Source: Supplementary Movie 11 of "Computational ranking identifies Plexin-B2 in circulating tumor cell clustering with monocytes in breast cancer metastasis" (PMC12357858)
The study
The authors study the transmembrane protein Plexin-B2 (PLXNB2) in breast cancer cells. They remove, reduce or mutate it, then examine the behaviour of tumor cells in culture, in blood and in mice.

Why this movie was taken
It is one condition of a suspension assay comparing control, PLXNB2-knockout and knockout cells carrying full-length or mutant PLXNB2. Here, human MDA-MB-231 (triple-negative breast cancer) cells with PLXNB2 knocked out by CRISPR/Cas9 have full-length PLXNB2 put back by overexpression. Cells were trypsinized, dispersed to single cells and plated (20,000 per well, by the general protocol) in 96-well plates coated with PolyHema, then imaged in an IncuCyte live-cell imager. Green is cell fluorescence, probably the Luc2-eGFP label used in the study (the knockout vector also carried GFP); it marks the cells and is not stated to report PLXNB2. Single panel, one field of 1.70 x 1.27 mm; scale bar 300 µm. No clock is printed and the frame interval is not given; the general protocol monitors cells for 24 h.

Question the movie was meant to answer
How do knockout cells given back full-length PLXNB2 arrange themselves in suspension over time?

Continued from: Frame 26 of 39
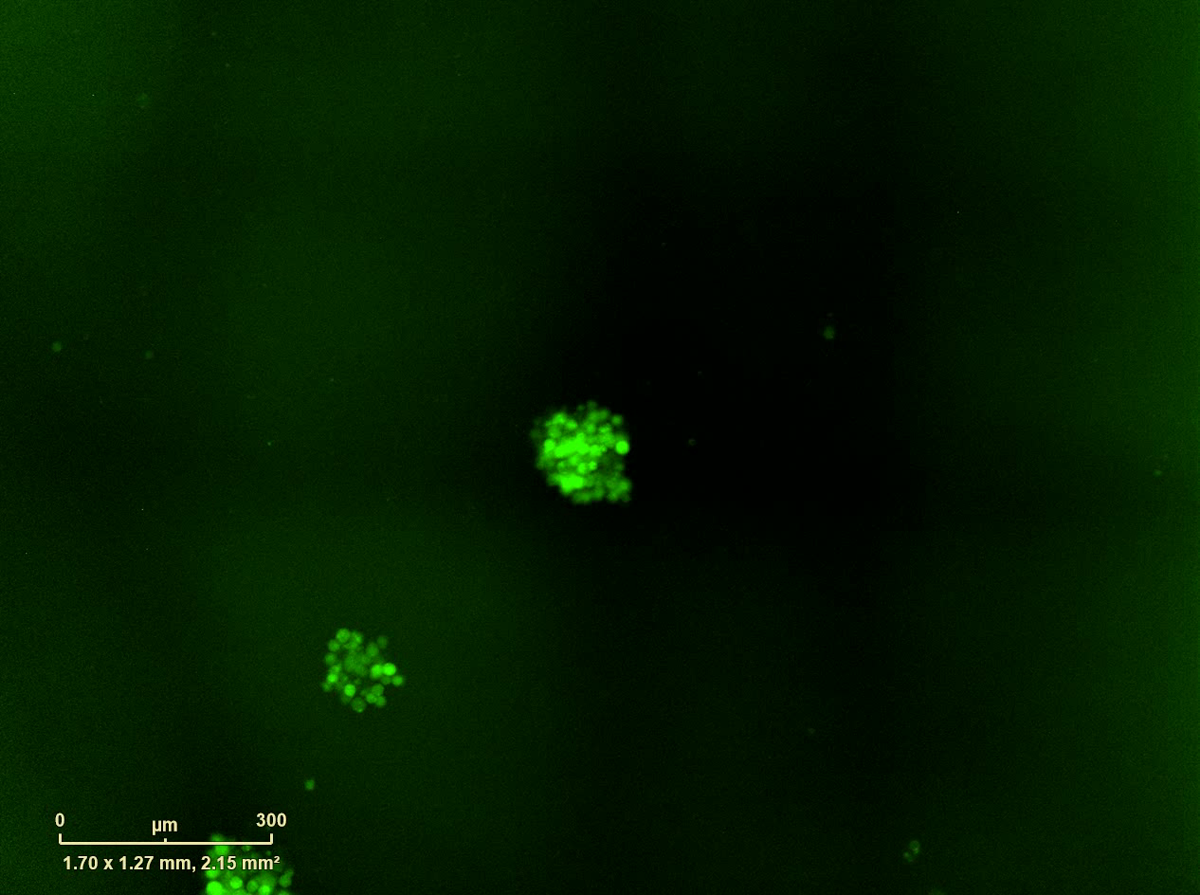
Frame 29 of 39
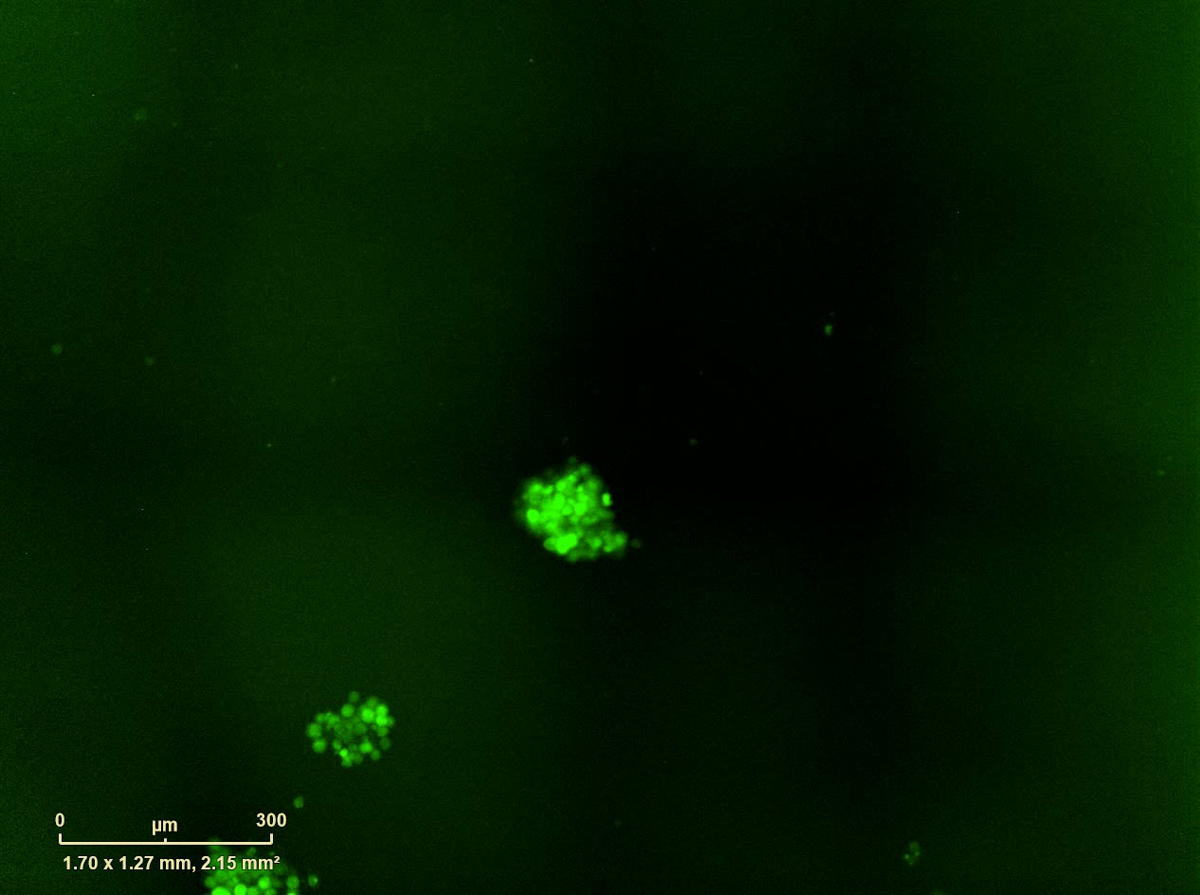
The dense aggregate and the joined cluster stay cohesive while both are carried about 85 µm in nearly the same direction, half of it in the last interval. The gap between them therefore hardly changes and adhesion cannot act across it. The single cell below moved only about 30 µm, again fitting slower fluid near the floor. The cluster is now about 160 µm from the large island, down from about 240 µm, but not touching.

The aggregate has uncovered more than half its earlier footprint without leaving a clear cell behind, which modestly strengthens the case that it picked up the lone cell. It has not rounded further: one corner has drawn out into a small lobe, with a dim cell at or just off its tip. That cell could be loosely held, arriving or being shed. The cluster lengthened with one cell hanging from its end, then became broad again, by turning or rearranging. Its cells remain round around internal gaps, so contacts persist without firm compaction.

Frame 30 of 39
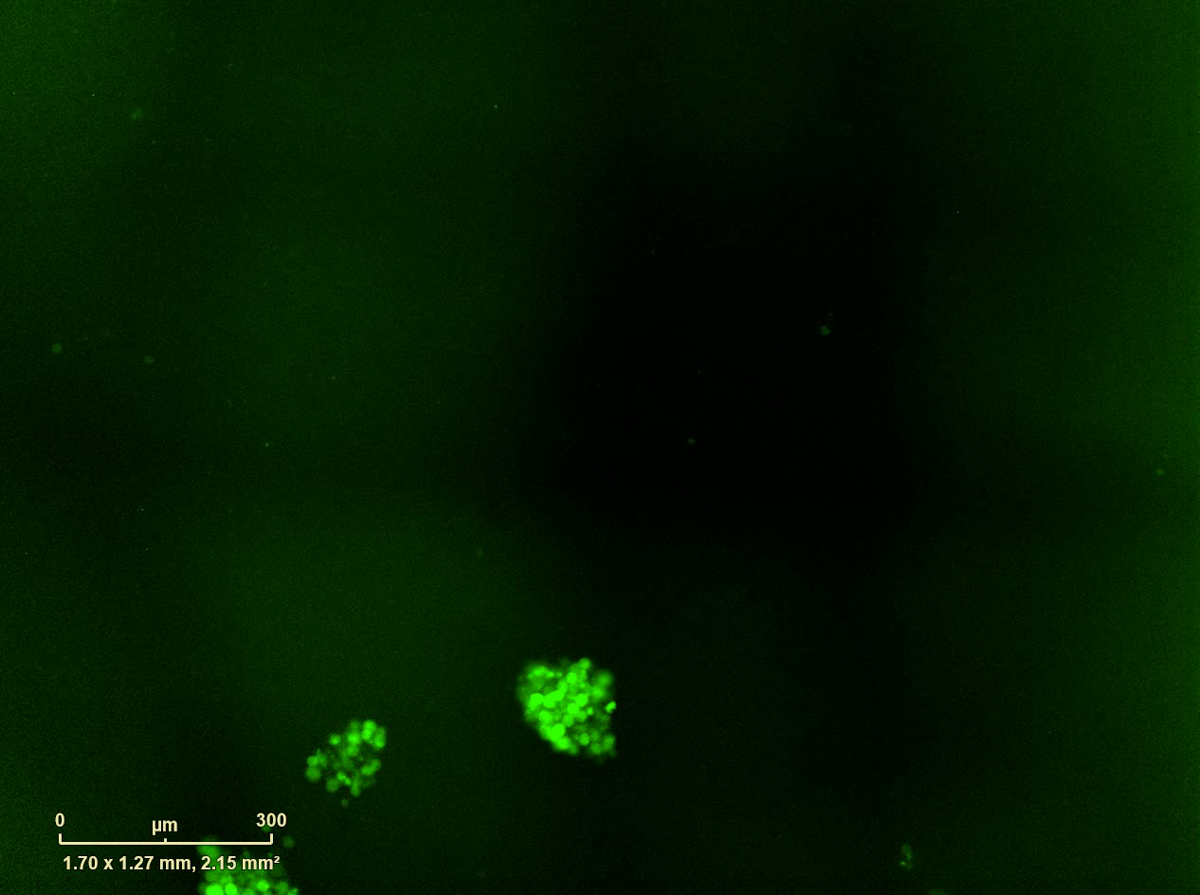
The dense aggregate is being carried as a cohesive body, covering about 280 µm in this one interval while the looser cluster moved only about 40 µm. Conspicuous cells keep roughly their places within it, so the contacts are holding neighbours together with little rotation. Such a jump by round cells on PolyHema again points to intermittent local current. It has narrowed the gap between the two from about 315 to 190 µm, still far too wide for adhesion.

The aggregate's small lobe has shortened by about a cell diameter, perhaps drawn in by cell-cell contacts, though tilt could do the same. The dim cell at its tip is no longer visible, so its fate is unknown. The old footprint is now fully exposed with no clear cell in it, which strengthens the case for pickup of the lone cell, although a faint new speck nearby could be a shed cell. Round outlines persist, and the cluster keeps its internal gaps: cohesion without firm compaction.

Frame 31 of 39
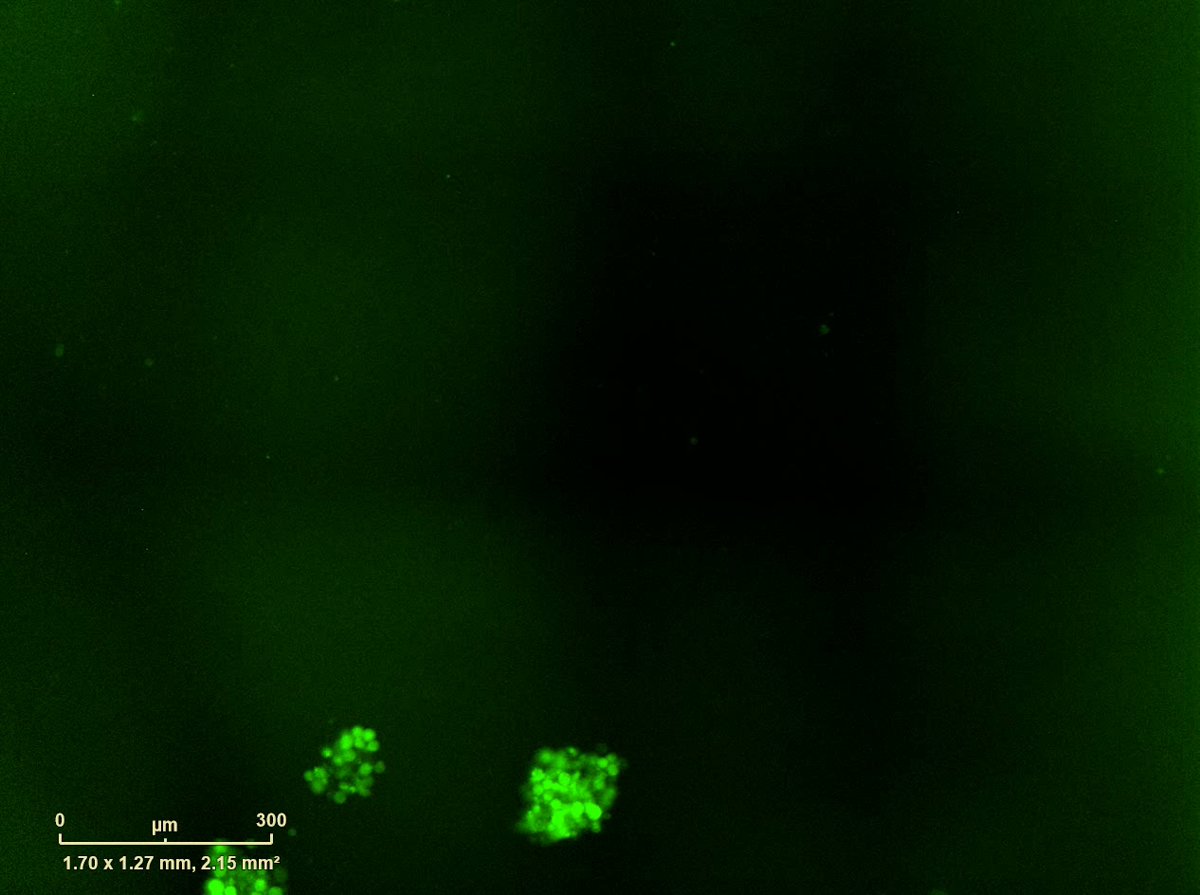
The dense aggregate is still travelling as one body, and it is now tumbling as it goes. It moved about 120 µm along nearly the same heading as its last, longer jump, while the looser cluster shifted only about 10 µm. Round cells without a foothold could hardly crawl together this far, so continuing local current is the likely cause. The gap between the two stays near 190 µm, so adhesion still has no chance to join them.

The aggregate's tapered outline now lies at a new angle and looks squarer at about the same size. Its bright cells have gone round together by nearly a quarter turn, largely keeping their places relative to one another. Its contacts therefore hold neighbours firmly enough for it to turn almost as a solid body; little neighbour exchange is needed to explain the change, though cells at other depths cannot be followed.

The cluster's dim hanging cell is no longer separate, perhaps drawn against its neighbours or hidden. Its upper cells hold together while gaps persist lower down, so it is cohesive but not compacted.

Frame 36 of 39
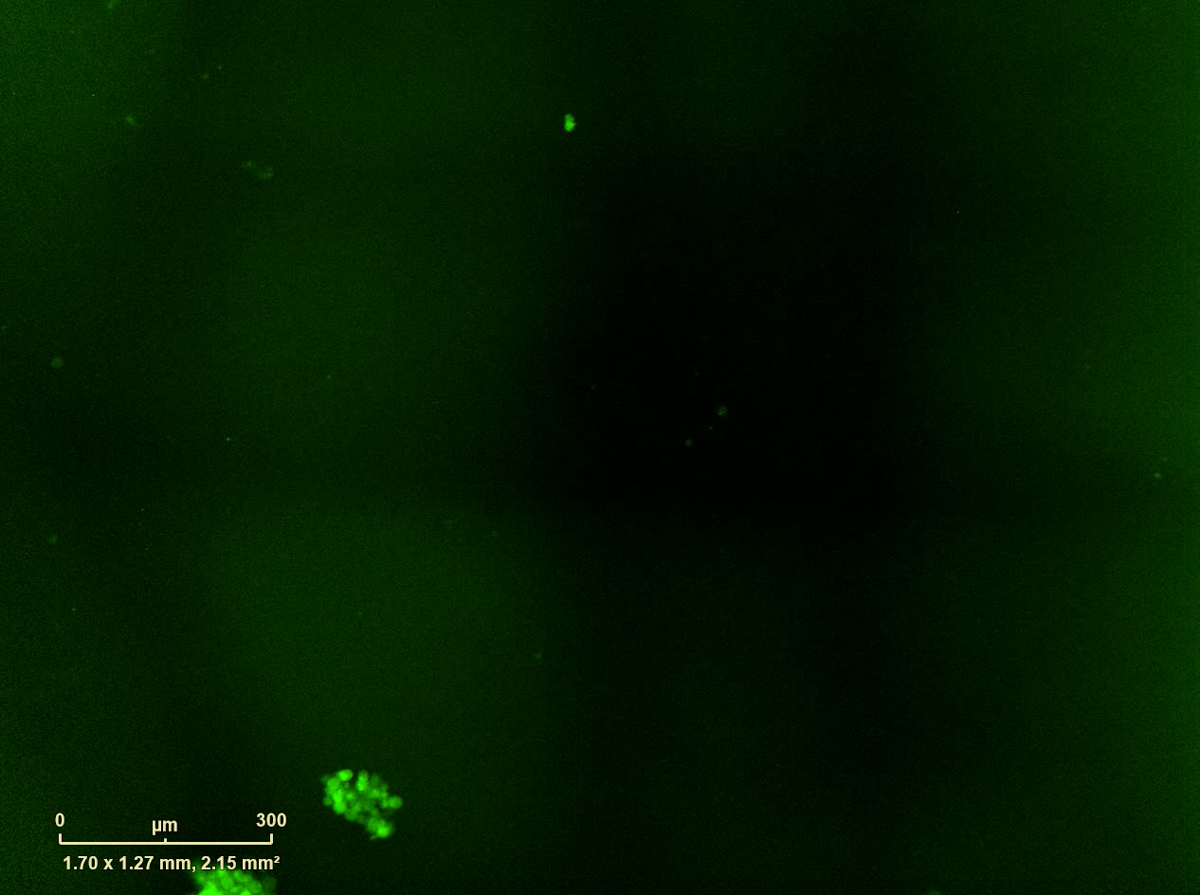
The smaller cluster is repacking while it turns, and its cells now sit somewhat closer. It lengthened upright, swung over into a slanting arc within one interval, then drew in gradually over the next three while moving little. The large gaps among its lower cells have mostly closed, probably as cells roll into neighbouring spaces and form new contacts, perhaps helped by cortical tension. The cells are still round, and this cluster has tightened and reopened before, so it is not yet firm compaction. It remains more than 100 µm from the large island.

The dense aggregate left view in a single interval, probably carried at least 200 µm past the lower edge, so its further assembly and any meeting with the island are unknown.

A dim round body, probably a cell, approached a nearly stationary one, narrowing their gap from about 245 to 65 µm without contact. My earlier rule that single cells stay put near the floor was therefore too simple. A bright body the size of one or two cells has also drifted in alone, so not every cell is in an aggregate.

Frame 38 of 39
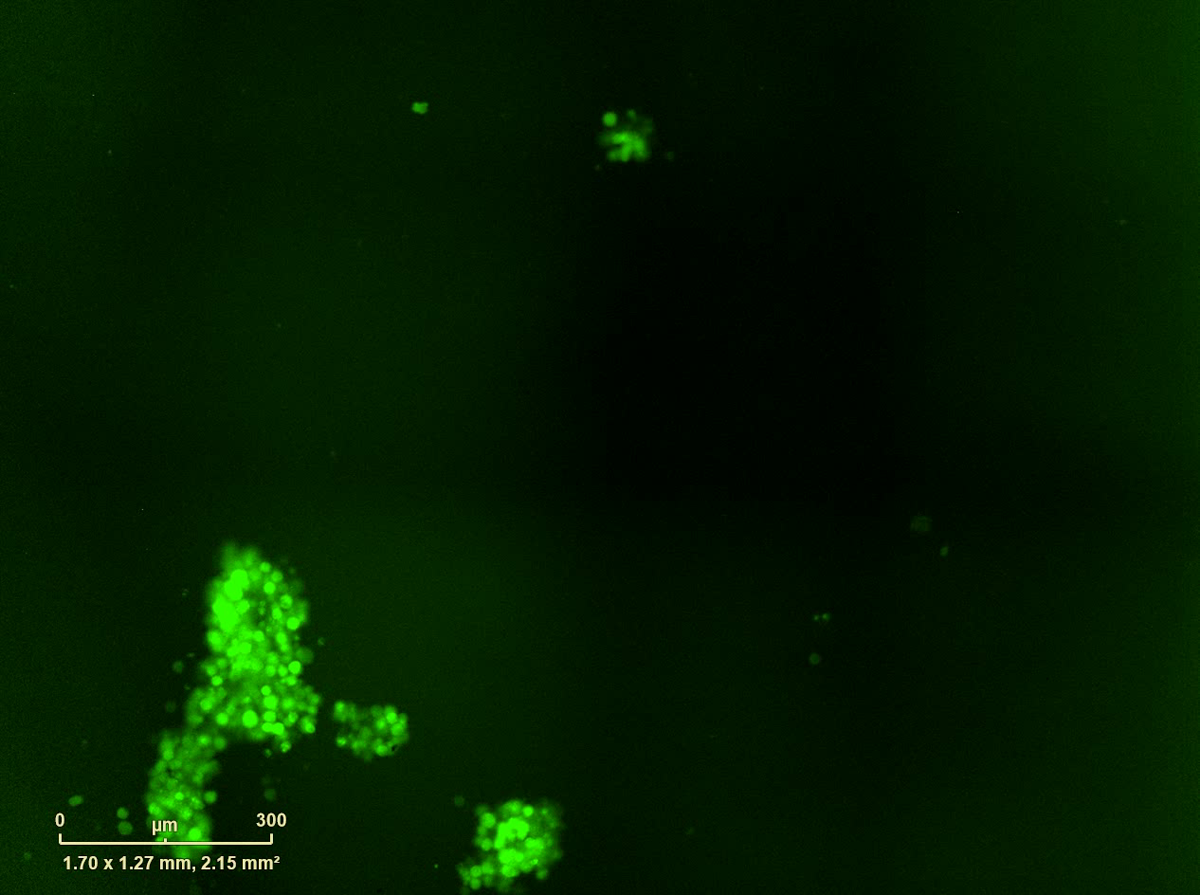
Most of the arrangement changed in one step: the aggregates barely moved at first, then several lay in new places one frame later. A strong current or a disturbance of the plate is likely. Objects moved by different distances, so a uniform stage shift cannot explain it, but the background light across the well changed in the same step, so this interval may not be like the others.

A large aggregate now lies where there was open medium, probably the left island returning some 450 µm. Its broad body covers about 40,000 µm², close to the left island's steady 37,000 µm²; the narrower tail adds about 11,000 µm². The island has therefore probably gained a group while mostly out of view, unless this is a different aggregate. The dense aggregate that left past the lower edge, or one like it, has reappeared too, and a loose cluster about 75 µm across is new.

If the identities are right, cell adhesion held both large groups through long transport. The island is multilayered around a bright core, yet its cells stay round and its tail hangs by a neck: cohesive, incompletely compacted. Several dim single cells surround it, either shed or never captured.

The smaller cluster moved about 100 µm and turned as one unit. It now sits roughly 20 µm from the island, correcting its isolation, but a gap remains, so capture is possible, not shown.

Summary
PolyHema denies these cells a foothold, so fluid supplies most of their meetings and cell-cell adhesion decides whether a meeting lasts. No clock is printed, so frames serve as times. At frame 1 the MDA-MB-231 cells already lay in a gapped raft about a millimetre long, with islands and scattered singles; two left islands had probably merged by frame 2. By frame 6 the raft's branches had folded into a broad sheet; by frame 10 most gaps in the left island had closed, though its projected area then stayed near 37,000 µm². The raft had drifted out of view by frame 16. Two small clumps nearly touched at frame 16, joined by frame 17, and by frame 25 behaved as one cluster. A dense, multilayered aggregate travelled and turned almost as a solid body (frames 25-31). By frame 38, after one abrupt step, large ones lay in view, one probably the returning left island with an added group. Contacts bore load yet let arms swing and small clusters open and close. Cells stayed visibly round, so strong cortical tension or broad contacts never clearly produced smooth spheroids.

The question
Knockout cells given back full-length PLXNB2 arrange themselves into cohesive, multicellular clusters that merge, thicken and persist, with few single cells left over. The movie answers this partly. Frames 1 and 6 show loose branches becoming denser groups; frames 16-25 show the clearest capture, with the bond surviving rotation; frames 26-38 show aggregates holding together through transport, but incompletely compacted. It cannot show that PLXNB2 causes the clustering. Cells were already grouped at frame 1, with about 90% of their area in groups larger than 2,000 µm², whereas the control, knockout and mutant clips open with nearly all cells scattered. The knockout cells also gather into loose rafts in their own clip, so grouping alone does not separate the conditions, and without clocks the stages cannot be matched. Drift across a single field also prevents reliable counts of cluster size or number, and the missing time scale prevents rates.

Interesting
First, cells cohere without compacting. The frame 26 rosette and frame 38 island keep round cells, which could mean adhesion is strong enough to hold but cortical tension or contact spreading is limited. MDA-MB-231 is reported to form loosely adhered spheroids anyway (PMC13116449), so this may belong to the line rather than to PLXNB2. I am fairly confident of the shape, less of the cause. Confocal stacks of actin and phosphomyosin, with Rap or ROCK perturbation, would test it.

Second, large aggregates often travel farther than nearby single cells (frames 25-30), though one probable cell later moved far. Taller groups may reach faster fluid, so clusters could sweep up singles; pickup here was probable, not proven. Bead tracking at several heights, with and without plate movement, would test it.

Third, GFP grows brighter in the grouped cells: the left island's mean signal roughly doubled from frame 2 to frame 18 and the joined cluster's rose by about two thirds from frame 17 to frame 37. Background stayed nearly steady over those frames and most small single cells stayed dim, so display scaling is an unlikely cause. Stacking, reporter accumulation in healthy grouped cells, or dim singles being damaged cells could each explain it; confidence in the cause is low. Dissociating timed samples for flow cytometry with a viability dye would separate these.

